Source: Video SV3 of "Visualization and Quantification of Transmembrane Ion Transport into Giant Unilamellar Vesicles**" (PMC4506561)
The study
The authors make cell-sized synthetic lipid vesicles (no living cells) and use fluorescence microscopy to test a small-molecule anion carrier, bis(thioureido)decalin 1, in their membranes.

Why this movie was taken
It is one of a series with different carrier amounts, including none. Here the membrane (POPC and cholesterol, 7:3) most likely contains 0.04 mol % carrier; this is inferred, as the file has no caption. Green is lucigenin, a dye trapped inside the vesicles whose fluorescence is quenched by chloride; the membrane is not labelled. Vesicles start with NaNO3 inside and outside. In these experiments, NaCl is added to the outside solution (about 50 mM chloride) after 30–60 s of imaging. Single confocal fluorescence view, 488 nm excitation. The series was followed for about 5 min after addition; the exact frame interval and scale are not given. The hydrogel was designed to yield vesicles 10–40 µm wide.

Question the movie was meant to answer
Does lucigenin fluorescence inside the vesicles change over the recording, how fast, and is it alike in all vesicles?

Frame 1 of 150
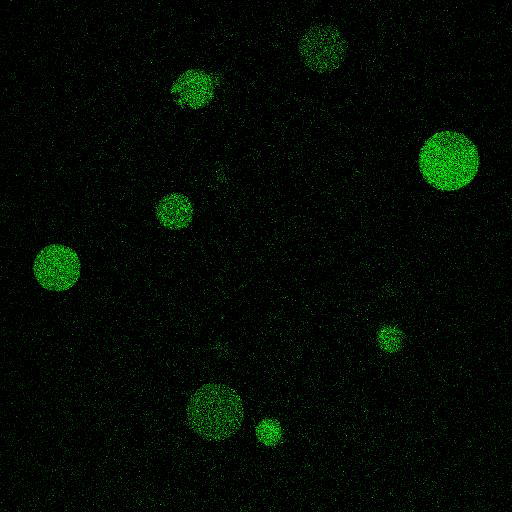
These giant unilamellar vesicles are cell-sized bags of salt solution, each enclosed by a POPC-cholesterol bilayer that chloride alone crosses very slowly. Lucigenin, trapped in the lumen, loses fluorescence when chloride collides with it, so it reports chloride entry. The decalin carrier, probably present at 0.04 mol %, should hold chloride by hydrogen bonds from its thiourea NH groups and shuttle it through the lipid. Because a net flow of negative charge would soon build an opposing voltage, chloride entry should be balanced by nitrate leaving, probably on the same carrier. Adding NaCl outside will supply the inward chloride gradient.

At this first frame the vesicles are most likely still in nitrate only, with lucigenin unquenched. Eight clear vesicles glow against a nearly dark outside solution, so they are retaining their dye. They already differ: the largest is brightest, while one nearly as wide gives under half its light and a somewhat smaller one about a third. Before chloride arrives, this probably reflects unequal dye loading during formation, so each vesicle must be judged against its own start. One vesicle has dark bites in its edge, and the largest has a dimmer patch just inside its upper edge, perhaps where dye-poor vesicles or lipid press against or sit inside them; the unlabelled membrane cannot settle this.

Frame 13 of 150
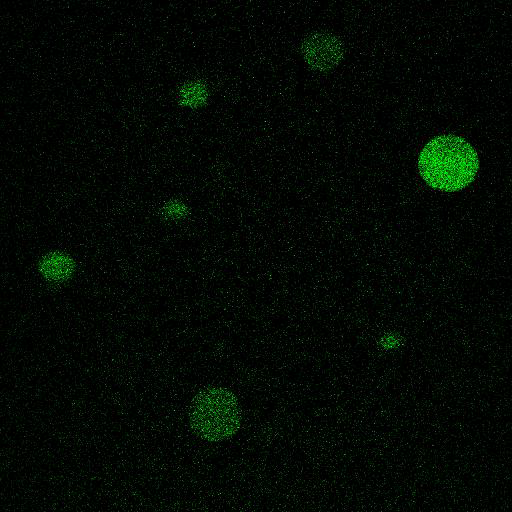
Through most of this interval the vesicles hold their lucigenin and show no clear quenching: each keeps its own brightness and sharp outline through frame 11, so neither dye leakage nor bleaching is appreciable.

By frame 13 most vesicles abruptly give smaller, softer discs, and the smallest, beside the large dim vesicle, is lost from view. This is probably not chloride entry, which would darken the lumen without shrinking its outline. The largest vesicle stays about as wide and bright as before. Osmotic water loss after salt addition fits poorly too: it should shrink all vesicles to a similar fraction and concentrate their dye. More likely the optical section moved, probably as NaCl was added, and now cuts the smaller vesicles near a cap. The addition itself is a guess from timing; if correct, the chloride gradient is just being established, and dimming in the off-centre vesicles cannot yet be read as transport.

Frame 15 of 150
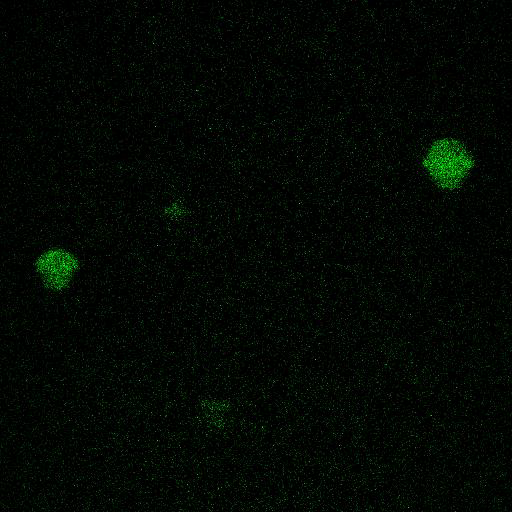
The vesicles are probably being displaced relative to the optical section while NaCl is added, and no chloride transport can be read yet. The upper notched vesicle and its dim neighbour widen again one frame after shrinking, with the notch back, then both vanish in the next, when the large dim vesicle also falls to a trace. Meanwhile the left-hand vesicle becomes wider and stays bright, while the largest narrows and loses about a quarter of its light. A shared chloride gradient should quench lucigenin without these size reversals, and osmotic water loss would not enlarge one vesicle as others disappear.

The largest vesicle's angular outline, and a brief waist in the large dim one at frame 14, are probably not membrane deformation: the focus shifts while each image is scanned line by line, so different heights of a vesicle are cut at different levels. The missing vesicles are probably out of focus, although bursting or being swept away remains possible until they are seen again. The retained glow shows that at least two vesicles still hold abundant, largely unquenched dye.

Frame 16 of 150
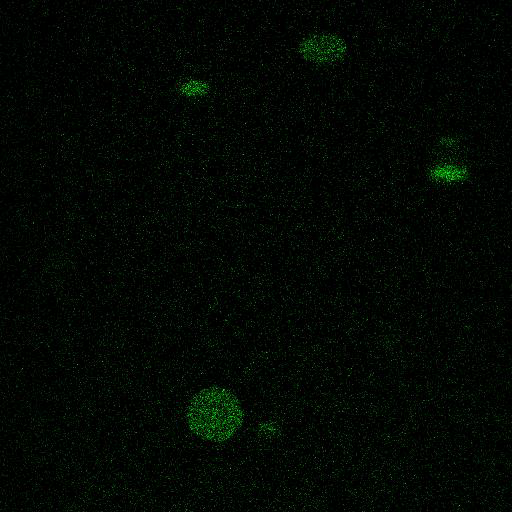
Most vesicles that had disappeared now return, so they were probably out of focus rather than burst, which settles much of the doubt in the last note. The large dim vesicle is again a full round disc with its small companion beside it, and two upper vesicles reappear, apparently the notched one and its dim neighbour. Quenched lucigenin should not recover like this while chloride stays outside, and dye lost by rupture would not come back.

The left-hand vesicle has almost vanished in one frame, and the largest is cut into a bright band below a fainter patch. Chloride entry does not fit the banding: small ions diffuse across tens of micrometres in a fraction of a second, so quenching should dim the whole lumen evenly. The sample or focus is probably still moving during each scan. Several vesicles still hold fluorescent dye, but the carrier's rate cannot yet be judged.

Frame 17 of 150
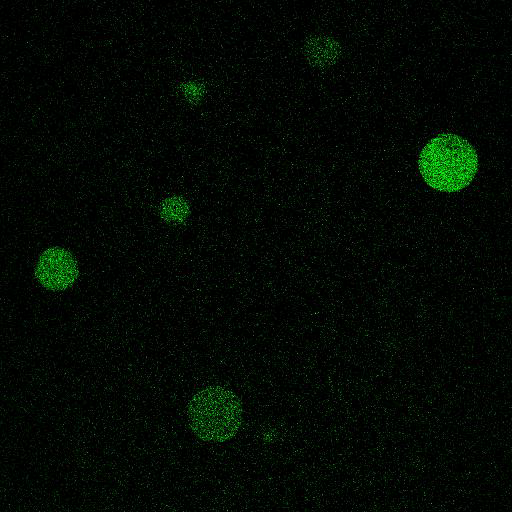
The vesicles have survived the disturbance with their membranes sealed and much of their lucigenin still inside. The largest, cut into bands one frame ago, is again a complete, bright, round disc. The left-hand vesicle returns from near-invisibility, and a smaller one reappears between it and the notched vesicle. Chloride would have to leave again to restore their light, so this supports a shift in focus over quenching or rupture. The largest vesicle's even glow shows that little chloride has entered it so far, if NaCl has reached it at all.

The large dim vesicle is the steadiest one to watch: it keeps its full width, sharp edge and, within frame-to-frame scatter, its light, so it shows no quenching. The notched vesicle, its dim neighbour and the smallest vesicle are faint and soft-edged, so probably still cut near a cap.

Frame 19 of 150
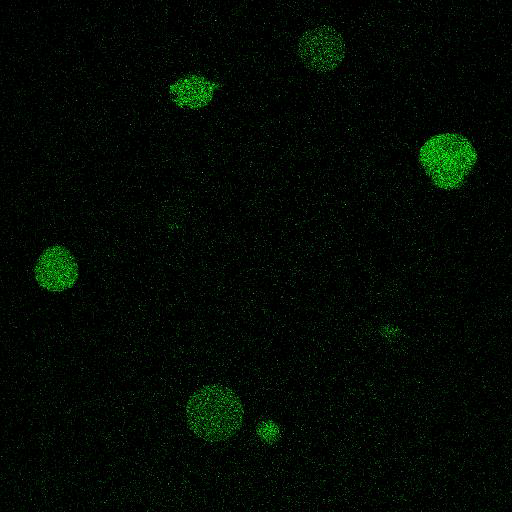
The vesicles still hold fluorescent dye, and the section through them is probably still moving, so chloride uptake cannot be separated from focus. The notched vesicle and its dim neighbour widen again, and the smallest one, beside the large dim vesicle, brightens, while the vesicle between the notched and left-hand ones fades almost to nothing. Chloride from a shared bath should not quench one vesicle while others recover; more likely the vesicles rest at different heights, so one shift centres some and loses others. The left-hand vesicle's flattened sides last one frame, and the largest is now narrowed below, again fitting motion during the scan better than membrane bending.

The large dim vesicle keeps its full width and starting brightness, so it still shows no quenching. The notched vesicle regains its indented edge and shows a small dye-filled point on one side, where a faint patch already sat before the disturbance, perhaps an attached smaller vesicle, so those irregularities probably belong to its structure.

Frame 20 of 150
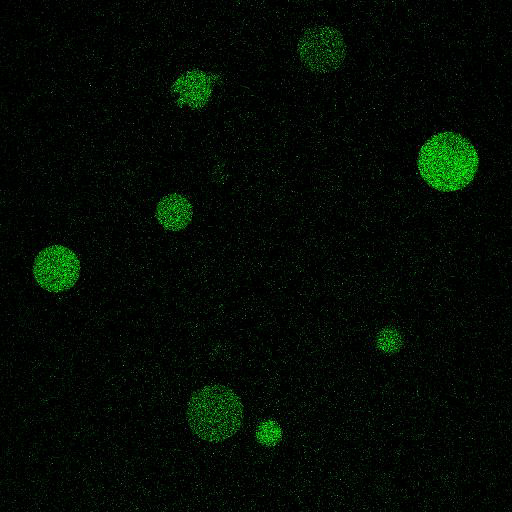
All eight vesicles have come through the disturbance intact, with lucigenin still sealed inside. The vesicle that had almost vanished between the notched and left-hand ones is back within one frame as a sharp, evenly filled disc, and the small one below the largest widens and brightens. Quenching by outside chloride would not reverse like this, and a burst vesicle would not refill, so the section has probably returned close to the vesicles' middles. The largest is round again, so its narrowing was not lasting membrane bending.

Their brightness ranking still resembles the first frame: the largest is brightest, while the large dim vesicle and the notched one's neighbour remain faint. So unequal dye loading still explains the differences best. If NaCl has now been added, the carrier has not yet brought in enough chloride for an obvious shared loss of light. The notched vesicle keeps its bites, supporting a real structural irregularity. If focus holds, steady dimming at constant width would become credible evidence of chloride entry.

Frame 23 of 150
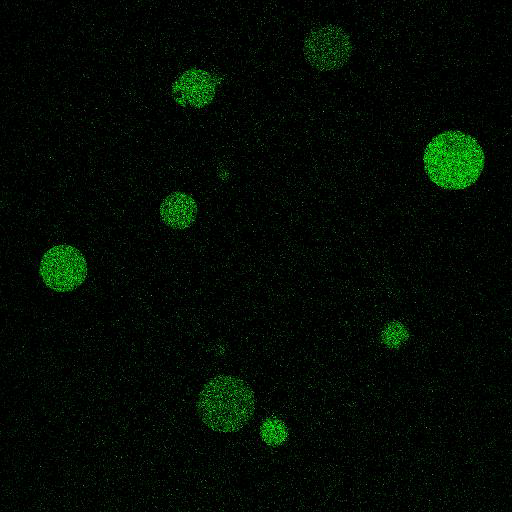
The vesicles now hold their lucigenin at nearly steady width, and none shows clear quenching. The largest and left-hand ones keep sharp, evenly filled discs, and any dimming is within flicker. If chloride is already outside, the sparse carrier has not yet brought in enough to take an obvious share of the light; this short steady stretch could also precede full mixing.

Between frames 22 and 23 most vesicles jump together by about a tenth of the largest one's width, but the large dim one moves about twice as far and shifts relative to its small companion, while the notched one barely moves. Such an abrupt, unequal step points to a pulse of flow past loosely held vesicles, perhaps from the addition or mixing, rather than to stage drift alone; the notched vesicle may be tethered.

That vesicle's bite now appears as a dark pocket almost ringed by dye, favouring a dye-poor vesicle or lipid pressed into or enclosed by it. Two very faint spots present from the start, one above the large dim vesicle and one near the middle vesicle, are probably small or out-of-focus vesicles.

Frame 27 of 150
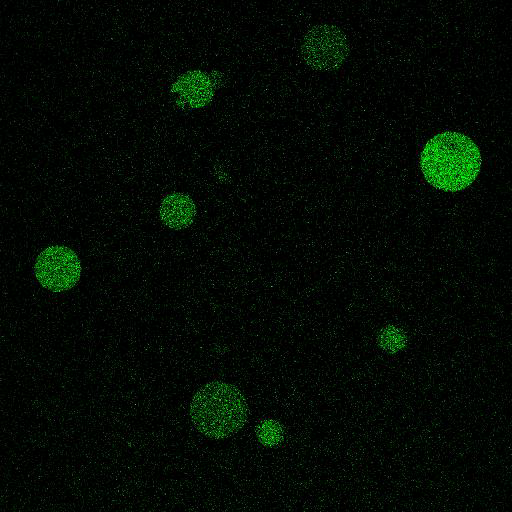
Chloride is now probably starting to enter the vesicles. All but the largest give less lucigenin light, about a tenth to a fifth below their start by frame 27, while their widths hold nearly steady; the loss is greatest in the small companion of the large dim vesicle. Shared, even dimming without shrinkage is what carrier-mediated chloride-nitrate exchange should produce, and the steady light before and after the disturbance argues against bleaching. The loss exceeds frame-to-frame flicker, but with only a few frames no rate can be assigned. The largest vesicle has lost at most a few percent.

The vesicles pushed aside at frame 23 now relax back towards their earlier places. The large dim one returns farthest and regains its distance from its companion, while the middle one lags. A recoil slowing over a few frames suggests elastic tethers or a returning flow after a brief pulse, not continuing drift. Because dimming begins within a few frames of that pulse, the flow may have delivered the chloride, though nothing here reports the bath.

The notched vesicle's pocket now opens to the outside, so a dye-poor body pressed into its edge seems likelier than one enclosed. Its side patch is clear again, supporting an attached small vesicle.

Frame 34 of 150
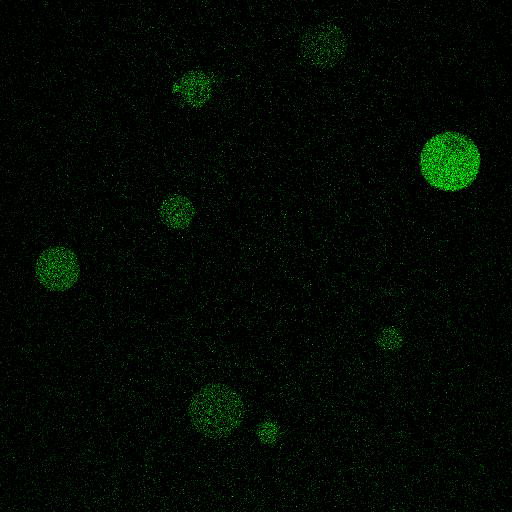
Chloride is now very probably entering most vesicles, which strengthens the onset in my last note. The left-hand, middle and notched vesicles, the notched one's neighbour and the large dim one lose lucigenin light gradually and together, down by about a third to nearly a half; both small ones lose over half, without the reversals seen during the disturbance. Each still glows throughout its lumen and narrows only slightly, far too little for a focus shift alone to explain the fading. Progressive collisional quenching, with nitrate probably leaving in exchange, fits this best. Bleaching remains unlikely given the steady light beforehand.

The vesicles do not respond alike. Among these seven the small ones quench fastest and the large dim one slowest, and the quenching signal scales roughly with the inverse of width, as expected if equal flux per area fills smaller volumes sooner. The largest breaks this rule: it has lost only about 6% of its light, roughly a tenth of what its size predicts. Unequal dye loading should not change the fractional quenching, and its signal is not clipped at the top of the recorded range, so slower chloride entry, through less carrier or extra bilayers, is likelier.

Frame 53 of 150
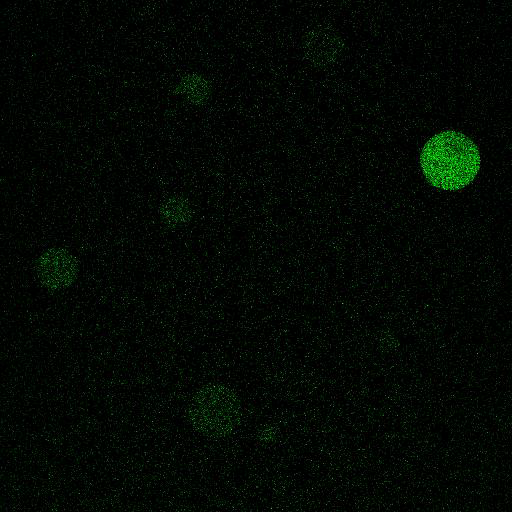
Chloride entry is now well supported: lucigenin quenching deepens steadily in seven of the eight vesicles, with no sudden step or recovery. The left-hand vesicle makes a strong case, falling to about a quarter of its starting light evenly across the lumen. Drift has nearly stopped, so continuing disturbance no longer explains the loss.

The seven also narrow, the left-hand one by about a tenth of its width. Added NaCl would draw water out and shrink vesicles; in a companion recording, vesicles that keep their light narrow similarly and brighten as their dye concentrates. If that happens here, the light understates the quenching; a slow section shift could contribute.

The two smallest vesicles fade almost into the background, the middle, left-hand and notched ones keep about a quarter, and the large dim one about a third. This size order still fits a similar flux per membrane area, although edges sinking into noise may exaggerate the loss in the smallest. The notched vesicle's side patch fades too, as a small attached vesicle would.

The largest vesicle has now lost about 15% of its light, starting at about the same time as the others. Size alone cannot explain so small a loss, because the large dim one is nearly as wide; less carrier or extra bilayers remain possible.

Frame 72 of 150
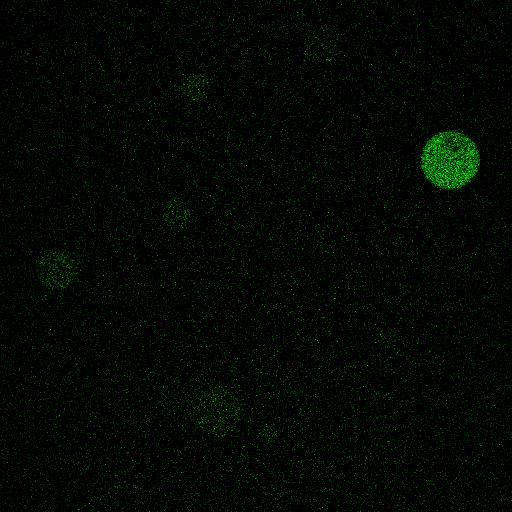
Chloride keeps entering, although the seven responsive vesicles now lose lucigenin light more slowly. The left-hand and large dim ones fade gradually at nearly constant width; the small one below the largest and the notched vesicle's neighbour are almost lost in background. Collisional quenching is hyperbolic, so each further millimolar removes less light; the inverse of the light, which tracks internal chloride (PMC8172623), still rises in most of them at about its earlier pace. The slowing therefore belongs mainly to the dye, and chloride entry itself has not clearly slowed, though faint signals make this approximate.

The largest vesicle continues its own steady decline and keeps nearly three quarters of its light, with its width only slightly reduced. Its persistence argues against bleaching or falling laser power as the cause of the others' loss, and slower chloride entry, perhaps through less carrier or extra bilayers, remains the likelier reason for its difference.

The darker patch inside that vesicle's upper edge, present since the first frame, stands out a little more. Chloride would spread through one lumen too fast to quench one spot, so a dye-poor inner vesicle or lipid body is probable.

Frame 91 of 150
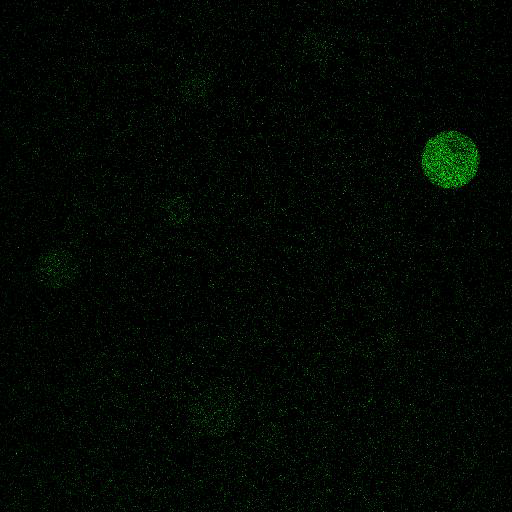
Chloride probably keeps entering the seven responsive vesicles, but their lucigenin is now so strongly quenched that further uptake barely registers. The left-hand and large dim vesicles fade a little more while staying put at about the same width. The small companion comes and goes in the noise, so its disappearance is not an event. A faint residual glow is expected even at chloride equilibrium, because collisional quenching is incomplete; this plateau therefore cannot show whether exchange has finished.

The largest vesicle keeps about two thirds of its starting light and is still declining slowly, so its membrane remains sealed to dye and is taking up chloride far more slowly. Chance is a poor explanation: at 0.04 mol %, even a 10 µm vesicle should carry hundreds of thousands of carriers. Uneven carrier incorporation during formation, or several stacked bilayers, is likelier. Stacked bilayers gain some support from two companion recordings that also image the membranes, where vesicles with brighter membranes tended to keep more of their lucigenin. The dark patch persists near the same edge, supporting a real dye-poor inclusion, though that alone does not prove extra bilayers.

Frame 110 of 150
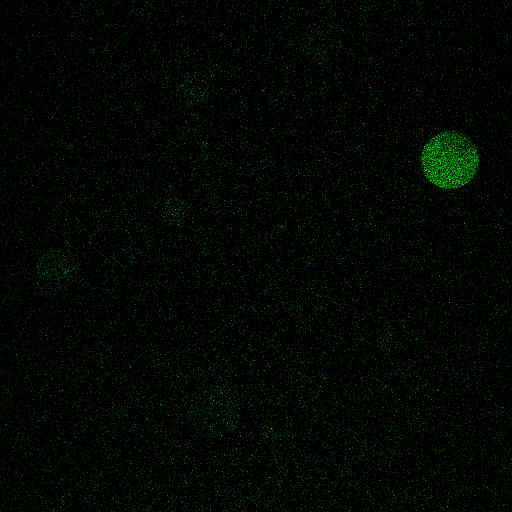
The seven responsive vesicles are now close to their floor of lucigenin light, and further chloride uptake is hard to follow. The left-hand and large dim vesicles lose roughly another sixth of their remaining light but stay in place at the same width, so dye loss by bursting or a focus change is unlikely. Most of the seven now keep about a tenth of their starting light or less, much like the floor in a companion recording where quenching was complete sooner, so these faint lumens could be near equilibrium, though noise prevents a firm test.

The largest vesicle keeps dimming at its own slow, even pace, to a little over 60% of its start. Light that stays flat before the shared onset and declines steadily after it fits very slow chloride entry. The vesicle stays round and sealed to dye. Its dark patch is hard to see in single frames by the end but persists when neighbouring frames are combined, so the dye-poor body has not left the section.

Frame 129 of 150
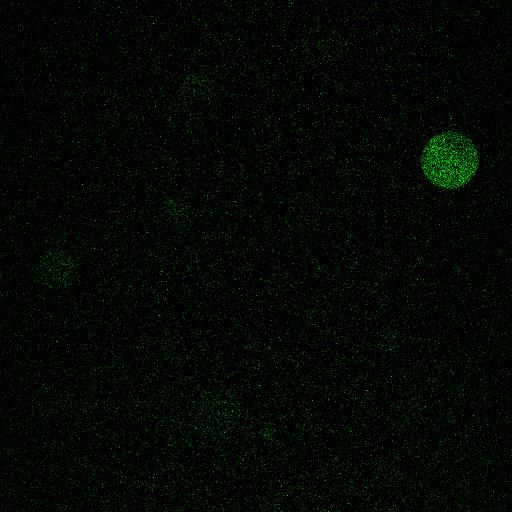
The seven responsive vesicles show almost no further quenching, so chloride-nitrate exchange in them is either near its end or hidden at the bottom of lucigenin's response. The left-hand and large dim vesicles keep their faint lumens at about the same place and width, while the smaller ones only flicker in and out of the noise. This persistent glow shows that at least the larger of them still hold dye.

The largest vesicle dims further, to a little under 60% of its starting light, with its outline only a few percent narrower than at the start. The inverse of its light has risen almost linearly since the shared onset, which fits a small, constant chloride entry through a carrier-poor or multilayered membrane. Slow bleaching can be only a minor part, because under the same illumination the vesicle showed no measurable loss before the onset.

Its darker patch remains near the upper edge, clearer in some frames than others, as expected for a lasting dye-poor body seen through noise.

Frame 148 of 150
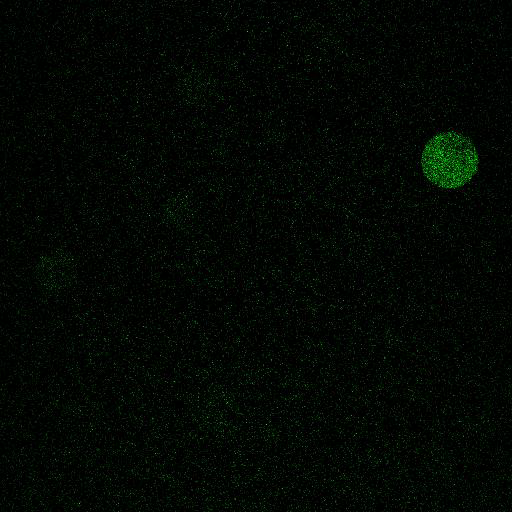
The seven responsive vesicles have almost stopped changing: chloride-nitrate exchange in them is near its end or no longer readable. The left-hand vesicle is perhaps slightly fainter, and the large dim, middle and notched ones persist only as weak patches. The smallest are lost in noise in single frames, but combining frames leaves a faint glow at their places, so they probably still hold quenched dye.

The largest vesicle stays round and sealed to dye but continues to dim at the same slow pace, to just over half its starting light, with no sign of levelling off. It is also about 6% narrower than at the start. Its dark patch remains near the upper edge, consistent with a persistent dye-poor inclusion.

Across the movie, lucigenin light fell gradually after the disturbance, fastest early and then levelling off, in seven of eight vesicles. That fits many carriers working in parallel rather than sudden rupture. The exception, probably carrier-poor or multilayered, shows that transport differs between vesicles, a spread that a bulk average would hide. Without a carrier-free control in this movie, attributing the entry to the decalin remains an inference.

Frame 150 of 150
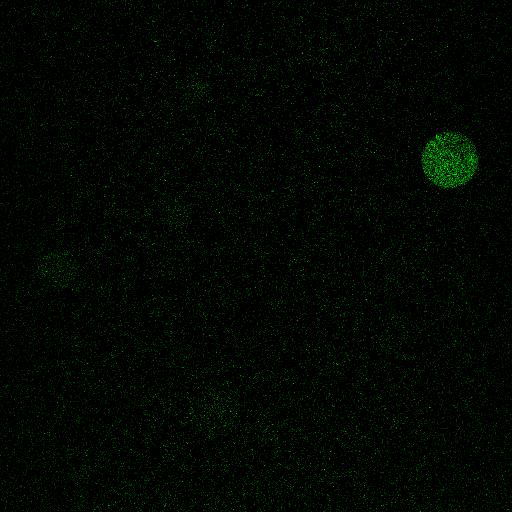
The system does not visibly change over these last frames: chloride-nitrate exchange in the seven responsive vesicles has either finished or fallen below what lucigenin can report. The left-hand and large dim vesicles keep faint lumens in the same places, and the middle and notched ones flicker near background. The small companion of the large dim vesicle shows briefly in frame 149, within its usual flicker.

The largest vesicle ends round, sealed to dye and still much the brightest, but with only about half its starting light, so it remains a membrane that chloride crosses far more slowly rather than not at all. A small irregularity at its upper edge appears in the last frame only and cannot be called an event. Telling a carrier-poor membrane from a multilayered one would need a membrane label, and adding a chloride-permeable channel would show whether its dye can still be quenched.

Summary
Each vesicle is a sealed droplet of nitrate solution containing lucigenin, which chloride quenches by collision. The carrier, probably at 0.04 mol %, should shuttle chloride inward through the bilayer while nitrate leaves, keeping charge balanced. From frames 1–11 eight vesicles held steady light. During frames 13–19 they shrank, vanished and reappeared, probably because adding NaCl moved them relative to the focus; by frame 20 all were back, still unquenched. At frame 23 a sudden flow pushed most of them aside, and they then relaxed back. Dimming began near frame 26. Seven vesicles reached half their light by frames 33–42, kept about a tenth to a third by frame 53, and were near their floor by frames 91–110. The largest dimmed slowly and steadily from about the same onset, to about half its light by frame 150. The seven also narrowed by roughly 10–20%, mostly before frame 53, and the largest by about 6%; osmotic water loss is probable, with focus shift possible. If the series runs about five minutes after addition, a frame lasts roughly 2–3 s, so the seven lost half their light within about 15–50 s of onset. That timing is inferred.

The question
Largely answered, except for absolute rate. Lucigenin fluorescence clearly falls: frames 26–53 show gradual dimming after focus recovers, and frames 91 and 150 show faint lumens remaining in place. The light falls fastest early and then levels off, but much of that levelling is the dye's hyperbolic response: inverse light, which tracks chloride (PMC8172623), rose at nearly the same pace in most of the seven until about frame 72. The vesicles are not alike: seven quench strongly, while in the largest the inverse light rises roughly a tenth as fast or less. Flat light before the onset argues against bleaching as the main cause in either group. Chloride entry is well supported. In a companion recording from the series most vesicles kept their light to the end, although a few dimmed; if that is the carrier-free one, the carrier accounts for most of the entry here. Carrier amounts for both need the captions.

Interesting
First, the largest vesicle resists quenching and has a dark patch near its upper edge from the first frame to the last. It may be multilayered or carrier-poor, with a dye-poor inner body. In two companion recordings with a membrane signal, vesicles with brighter membranes tended to keep more lucigenin (rank correlations about 0.8 and 0.6, 13 vesicles each), which favours extra bilayers. I am confident of the resistance, less of the cause. A membrane dye in this sample would reveal extra bilayers, a labelled carrier its content, and a chloride-permeable channel whether the dye can still be quenched.

Second, smaller vesicles faded sooner (frames 34–53): among the seven, early quenching scaled roughly with inverse width, as equal flux per membrane area predicts. Half-times also rose with width in two companion recordings. Confidence is moderate, because focus and noise affect small vesicles most and some vesicles break the rule. Stacks of images from many vesicles, fitted for quenching rate against radius, would test this.

Third, vesicles of similar width started with very different brightness (frame 1), suggesting unequal dye capture as they formed from the hydrogel. I am fairly sure of the difference, less of the reason. Lifetime imaging before chloride would separate dye concentration from prior quenching, and a second encapsulated dye would show whether loading varies for other solutes.

